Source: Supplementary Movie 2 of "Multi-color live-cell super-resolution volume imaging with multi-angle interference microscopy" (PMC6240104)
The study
The authors build a light microscope that combines structured illumination (for lateral detail) with evanescent illumination at several incident angles (for depth), and test it on structures close to the coverslip in fixed and live cells.

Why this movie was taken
It is a live-cell test of the method. It shows mitochondria labelled with the dye Atto 647N in a live U2OS cell (human cell line); no treatment is described. Each frame is a reconstruction from images at ten incident angles, shown as a single panel. Colour codes depth relative to the coverslip over a 600 nm range (bar at top right, red to purple; which end is nearest the coverslip is not marked). Background was removed by software segmentation, so black means no retained signal, and small gaps may come from processing. Frames are 2 s apart; the printed clock runs from 00:00 to 00:38 (min:s). Scale bar 2 µm.

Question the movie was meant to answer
How do the shape, lateral position, depth and connections of individual mitochondria behave over time near the coverslip?

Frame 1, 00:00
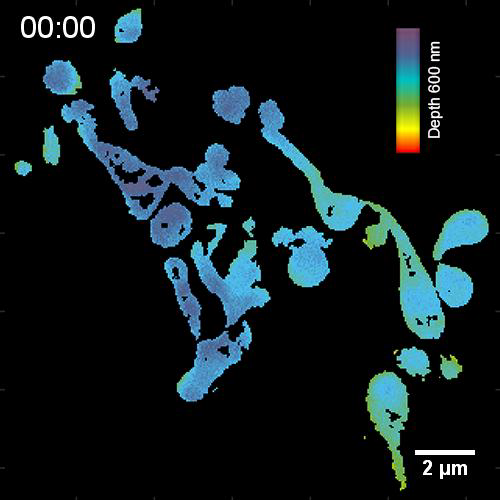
The mitochondria lying against the coverslip in this living human U2OS cell are filmed here, labelled with Atto 647N. Each is a double-membraned compartment that makes ATP from the proton gradient across its inner membrane. In cells like this they usually form tubules under half a micrometre wide, remodelled by mitofusin- and OPA1-driven fusion and Drp1-driven fission, and moved by motors on microtubules. The movie asks how single organelles change shape, position, depth and connections over 38 seconds, enough to catch sliding, bending or a single division.

At the start the population is mixed and partly swollen. Many mitochondria are round or teardrop-shaped and over 1 µm wide, while others remain elongated or join in a branched cluster. One long mitochondrion alternates bulbs with thin necks, a pearled form that may reflect membrane tension, osmotic swelling or light stress; a still cannot say which, nor whether the necks are about to divide. This chain also changes depth along its length, and the branched cluster sits mostly at a different level from the teardrop bodies, so the organelles occupy several planes within 600 nm. Apparent separations may be links lying outside the retained signal, and small holes may be segmentation gaps rather than internal structure.

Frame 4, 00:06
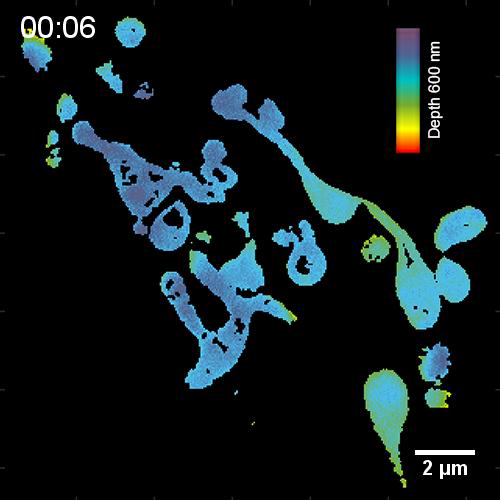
The mitochondria reshape at their tips and contacts while the larger bodies stay put. At one end of the branched cluster, the terminal lobe pulls away as a small separate body by 00:04 and stays apart, while the end left behind rounds up. That fits fission, but a thin link outside the retained signal, or two touching organelles parting, would look similar.

Lower in the group, the slender mitochondrion and its neighbours join by 00:02, and a side arm extends about 1 µm, its tip at a different depth. Motor pulling along a microtubule probably draws it out. Beyond the pearled chain's terminal bulb, a free round mitochondrion touches the bulb at 00:02, parts again, then shifts about 0.6 µm sideways in the last 2 s; that is roughly 0.3 µm/s, within the motor-driven range.

The pearled chain keeps its necks, so they are not dividing on this timescale. A bridge to the round body at its other end, separate until now, appears only at 00:06, so fusion is unproven. Two swollen mitochondria look ring-like, through true hollowing or lost dim signal.

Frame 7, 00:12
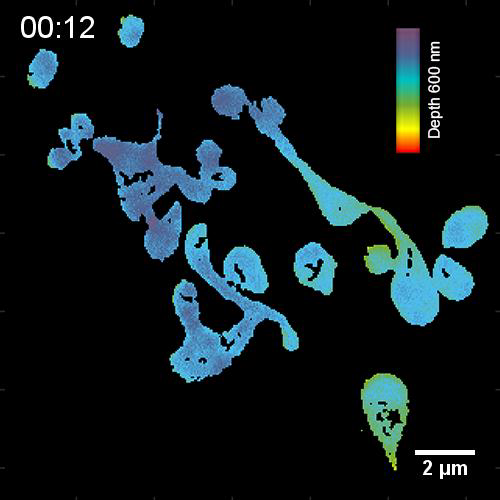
The mitochondria exchange contacts at their edges, and the faster moves last only one or two frames. The round mitochondrion that was already travelling doubles back, covers about 1.5 µm in 4 s, reaches the chain's terminal bulb at 00:10, and is no longer separate by 00:12. It may have fused, slid over or under the bulb, or left the imaged depth; contact alone proves no membrane merger.

The side arm pauses, lengthens by about 1 µm, then its tip rounds up, as if pulling by a motor had eased. The tip's depth offset appears mainly while it moves, so my earlier height difference may be motion between angles.

At the branched cluster's outer end, small neighbours join at 00:10, then form a separate lobed group at 00:12, fitting fusion then fission or brief touching. The teardrop body beside the cluster touches it at 00:12, as it had at 00:02. A 1.4 µm thin tubule, seen only now, is probably motor-drawn. The bridge between the chain and the round body at its far end vanishes, then partly returns at 00:12, so this is still an intermittent contact rather than proven fusion.

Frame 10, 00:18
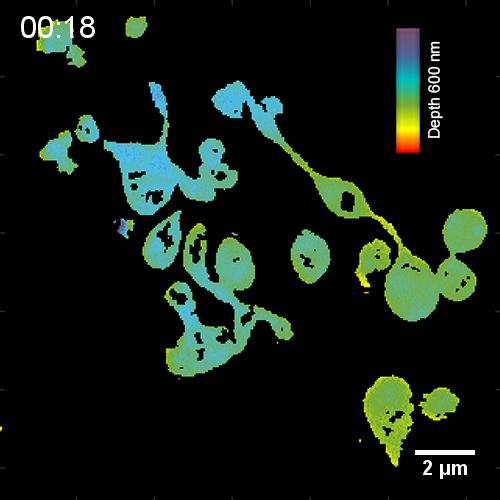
The pearled mitochondrion beads more strongly: its tapered flanks narrow step by step, the middle swelling becomes a distinct spindle and the terminal bulb rounds up. Membrane and matrix are probably flowing from necks into bulbs, as expected from membrane tension or swelling. The bridge to the round body at its far end is broken at 00:14, then continuous at 00:16 and 00:18, so this once-separate body is becoming a fusion candidate.

The teardrop parts from the branched cluster by 00:14, with a gap of about 0.3 µm. It was already a separate body earlier, so its contact at 00:12 was probably brief touching rather than the start of a fission. The thin tubule lengthens to about 2 µm while its tip swells, fitting motor pulling with contents following.

Two round mitochondria beyond the terminal bulb gain a narrow bridge at 00:14 that persists, compatible with fusion or tethering. A two-lobed body appears beside the outlying tapered mitochondrion at 00:14; it may be the traveller back in the imaged layer, which weakens the case that it fused with the bulb.

Between 00:16 and 00:18 every mitochondrion shifts depth in the same direction, which suggests focus or reconstruction drift, or whole-cell movement, rather than individual transport.

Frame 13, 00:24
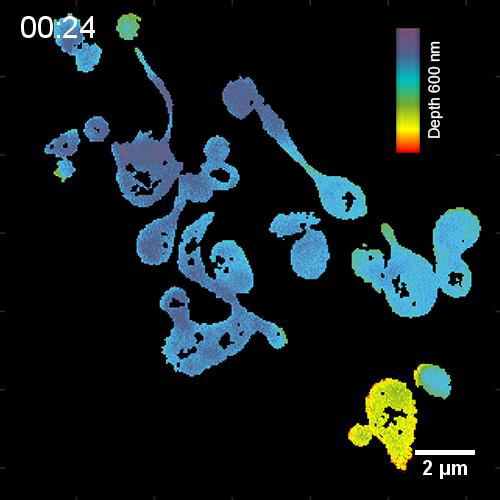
The pearled mitochondrion now appears to divide at its lower neck. The neck is still continuous at 00:20, breaks by 00:22 with a gap of little over 0.1 µm, and opens to about 0.6 µm by 00:24; the spindle rounds into a teardrop and a short stub stays on the terminal bulb. Recoil of the ends fits scission of a stretched tube better than lost signal, though whether Drp1 or tension cut it is unknown.

Beyond the terminal bulb, the bridge between the two round mitochondria broadens into a wide waist, strengthening the case for fusion. The small body beside the bulb regains contact by 00:20.

The thin tubule extends another 1.2 µm or so as its swollen tip slims, probably as motors spread its contents along it. The teardrop beside the branched cluster draws out a narrow neck that meets the cluster by 00:20 and stays connected through 00:24. This link outlasts its earlier single-frame touches, so fusion is possible, but overlap is not excluded.

Most mitochondria return by 00:20 to the depth they had at 00:16, so the shared shift lasted a single frame; that fits a momentary focus or reconstruction offset. The large, outlying tapered one then moves the opposite way, so its change may be its own.

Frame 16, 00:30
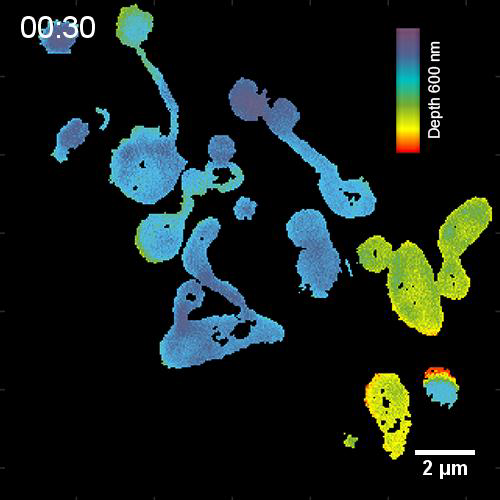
The pearled mitochondrion's division now looks real. The gap at its lower neck stays at 0.7–0.8 µm, the severed stub draws back into the terminal bulb by 00:28, and that bulb lengthens. The surviving neck thickens into an even tubule, probably because contents and membrane redistribute once tension eases. The round body at the far end stays joined beside the chain's original end bead.

The branched cluster loosens: the limb bearing the loop and teardrop parts from the main body by about 0.35 µm at 00:28, and only a hairline gap remains at 00:30. Fission or touching organelles sliding apart would both fit; the teardrop stays with the limb.

Between the chain and the slender mitochondrion, two bodies lie apart at 00:26, then share a broad waist from 00:28. That fits fusion, though overlap would look similar. The thin tubule meets the round mitochondrion beyond its tip by 00:26 and is still joined at 00:30.

Depth now changes regionally: the terminal bulb's outer neighbours shift first, the bulb follows, and central mitochondria barely move, so global drift is unlikely. The swollen body beside the slender mitochondrion shifts the same way as it fades, then vanishes, probably leaving the imaged layer. The slender mitochondrion's large hollow fills within 2 s, suggesting that its gap was lost dim signal.

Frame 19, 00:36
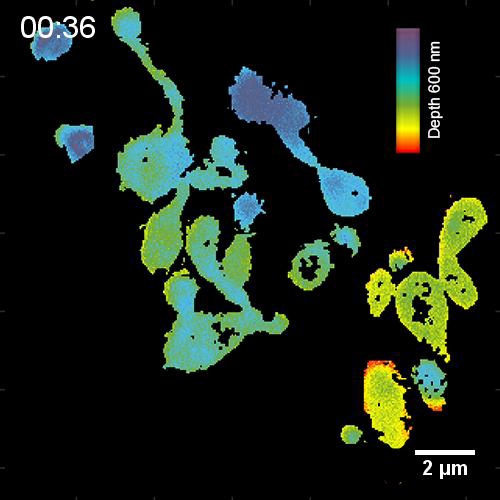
The severed terminal bulb stays apart from the chain but is reshaped from its other end. By 00:32 a tubule over 1 µm long has been drawn from its tip, turning the bulb into a teardrop; the tubule persists at 00:34, and mostly a tapered point remains at 00:36. Brief motor pulling, then release and elastic retraction, fits best, though its outer part may have left the imaged layer. The tubule's extreme depth at 00:32 probably reflects motion between angles.

The surviving chain beads again: its tubule pinches sharply beside the teardrop without dividing, while the end bead and the round body joined to it broaden together.

In the branched cluster, the limb that had loosened is still just apart at 00:32, then touches the main body again from 00:34, so its parting was not a lasting division, or the link was only hidden.

The central pair shifts depth at 00:34, then leaves only a ring and a separate fragment, so my fusion reading is weakened; overlap followed by departure fits too. The thin tubule's link to the round mitochondrion lapses at 00:32 and 00:34 and returns at 00:36. The swollen body beside the slender mitochondrion reappears by 00:36 at its shifted depth, so it had probably left the layer.

Depth shifts in the branched cluster before the slender mitochondrion, while the chain hardly changes, supporting regional movement over focus drift.

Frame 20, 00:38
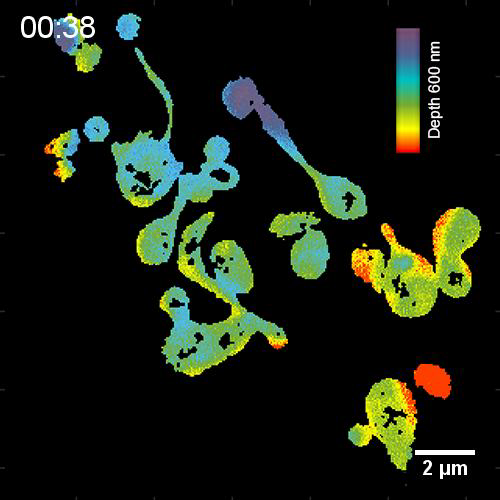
The mitochondria's shapes cannot be followed into this last interval, because the outlines at 00:38 repeat those of 00:24, down to the necks, gaps and small holes. The overlap with 00:24 is about 98%, against 48% with 00:36, whereas successive frames elsewhere overlap by roughly 65–73%. The terminal bulb shows again the stub it had drawn in by 00:28, its tapered end is gone, and the chain's sharp pinch is a smooth taper. Organelles that had bent, parted and retracted would not all return to an earlier form within 2 s, so a reused segmentation outline is far likelier than any reversal.

The depth values do differ from those at 00:24, so they may come from new images read inside old outlines. Where a mitochondrion had moved on, the outline would enclose mostly background, which explains the extreme depths along the displaced edges of the bulb and its neighbours, and across the whole body beside the outlying tapered mitochondrion.

The slender mitochondrion, the cluster's teardrop and the terminal bulb keep typical depths near those of 00:36, as expected if their regional shift had lasted. That support is weak, and nothing here shows a new division, fusion or extension.

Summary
The mitochondria near the coverslip continually exchange contacts, shape and contents. Elsewhere, mitofusins and OPA1 fuse them, Drp1 divides them and motors draw tubules along microtubules; none of these is labelled here. The population is swollen and mixed from 00:00. A round mitochondrion doubles back and covers about 1.5 µm between 00:06 and 00:10, probably motor-driven. A thin tubule grows from the branched cluster at 00:12 to about 3 µm by 00:24 and meets a round mitochondrion by 00:26. The pearled chain gains a round body at its far end, joined from 00:16, while its lower neck breaks by 00:22 and opens to about 0.6 µm by 00:24. The gap persists to 00:36 as the stub retracts and the surviving chain redistributes its bulbs.

The 00:38 frame repeats the 00:24 outlines, including small holes, with different depth values, so a reused segmentation outline is likely and its extreme edge depths probably reflect the mismatch. Reliable shape evidence ends at 00:36.

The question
The movie answers partly. Shape and lateral position are clear: mitochondria bead, round up and extend tubules within seconds, while larger bodies move less (00:00, 00:12, 00:30). For connections, the chain's division is the strongest case, with the neck intact at 00:20, broken at 00:22 and wide open from 00:24 to 00:36. Fusions remain candidates, because overlap or contact can look the same. The best are the bridge between the two outer round bodies, present from 00:14 to 00:36, and the round body at the chain's end. The teardrop joins a limb of the branched cluster from 00:20, but that limb parts from the main body at 00:28–00:32 and touches it again by 00:34. Depth is least certain. A shift shared by all mitochondria at 00:18 reverses within 2 s and is probably an offset. By 00:30 the terminal bulb and its neighbours have shifted while the chain has not, suggesting regional movement. The study's 3D rendering of the same cell places this shift toward its zero-depth face, presumably the coverslip side. The 00:38 frame should not be used for shape, and its depths are doubtful.

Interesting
First, the pearled chain divides at a pre-existing neck, and its stub then retracts. Membrane tension could help select the site, with or without Drp1. I am fairly confident of the division, but not of its cause. Beading itself may be provoked by imaging: in fibroblasts stained with red mitochondrial dyes, excitation light alone produces pearl-necklace mitochondria (PMC11853634). Imaging labelled Drp1 and a matrix marker, with Drp1 knockdown and lower light doses, would test this.

Second, the branched cluster sends out a thin tubule that repeatedly gains and loses its link to a round mitochondrion. Elsewhere, KIF5B draws such tubules along microtubules (PMC7478960), so this may be a motor-drawn exploratory tubule that permits brief exchange. Growth is clear; continuity is uncertain. Matrix photoactivation would test exchange, and KIF5B depletion or nocodazole would test pulling.

Third, a loop on the branched cluster keeps its hole at 00:12, 00:24 and 00:30, although most of its outline drops out at 00:28 and other holes come and go. It may be a true ring mitochondrion, but most ring-like mitochondria formed after loss of membrane potential proved to be indented spheres without a through hole (PMC5762872). I hold this only loosely. Raw images with outer-membrane and matrix labels would test the ring; a membrane-potential dye would test stress.

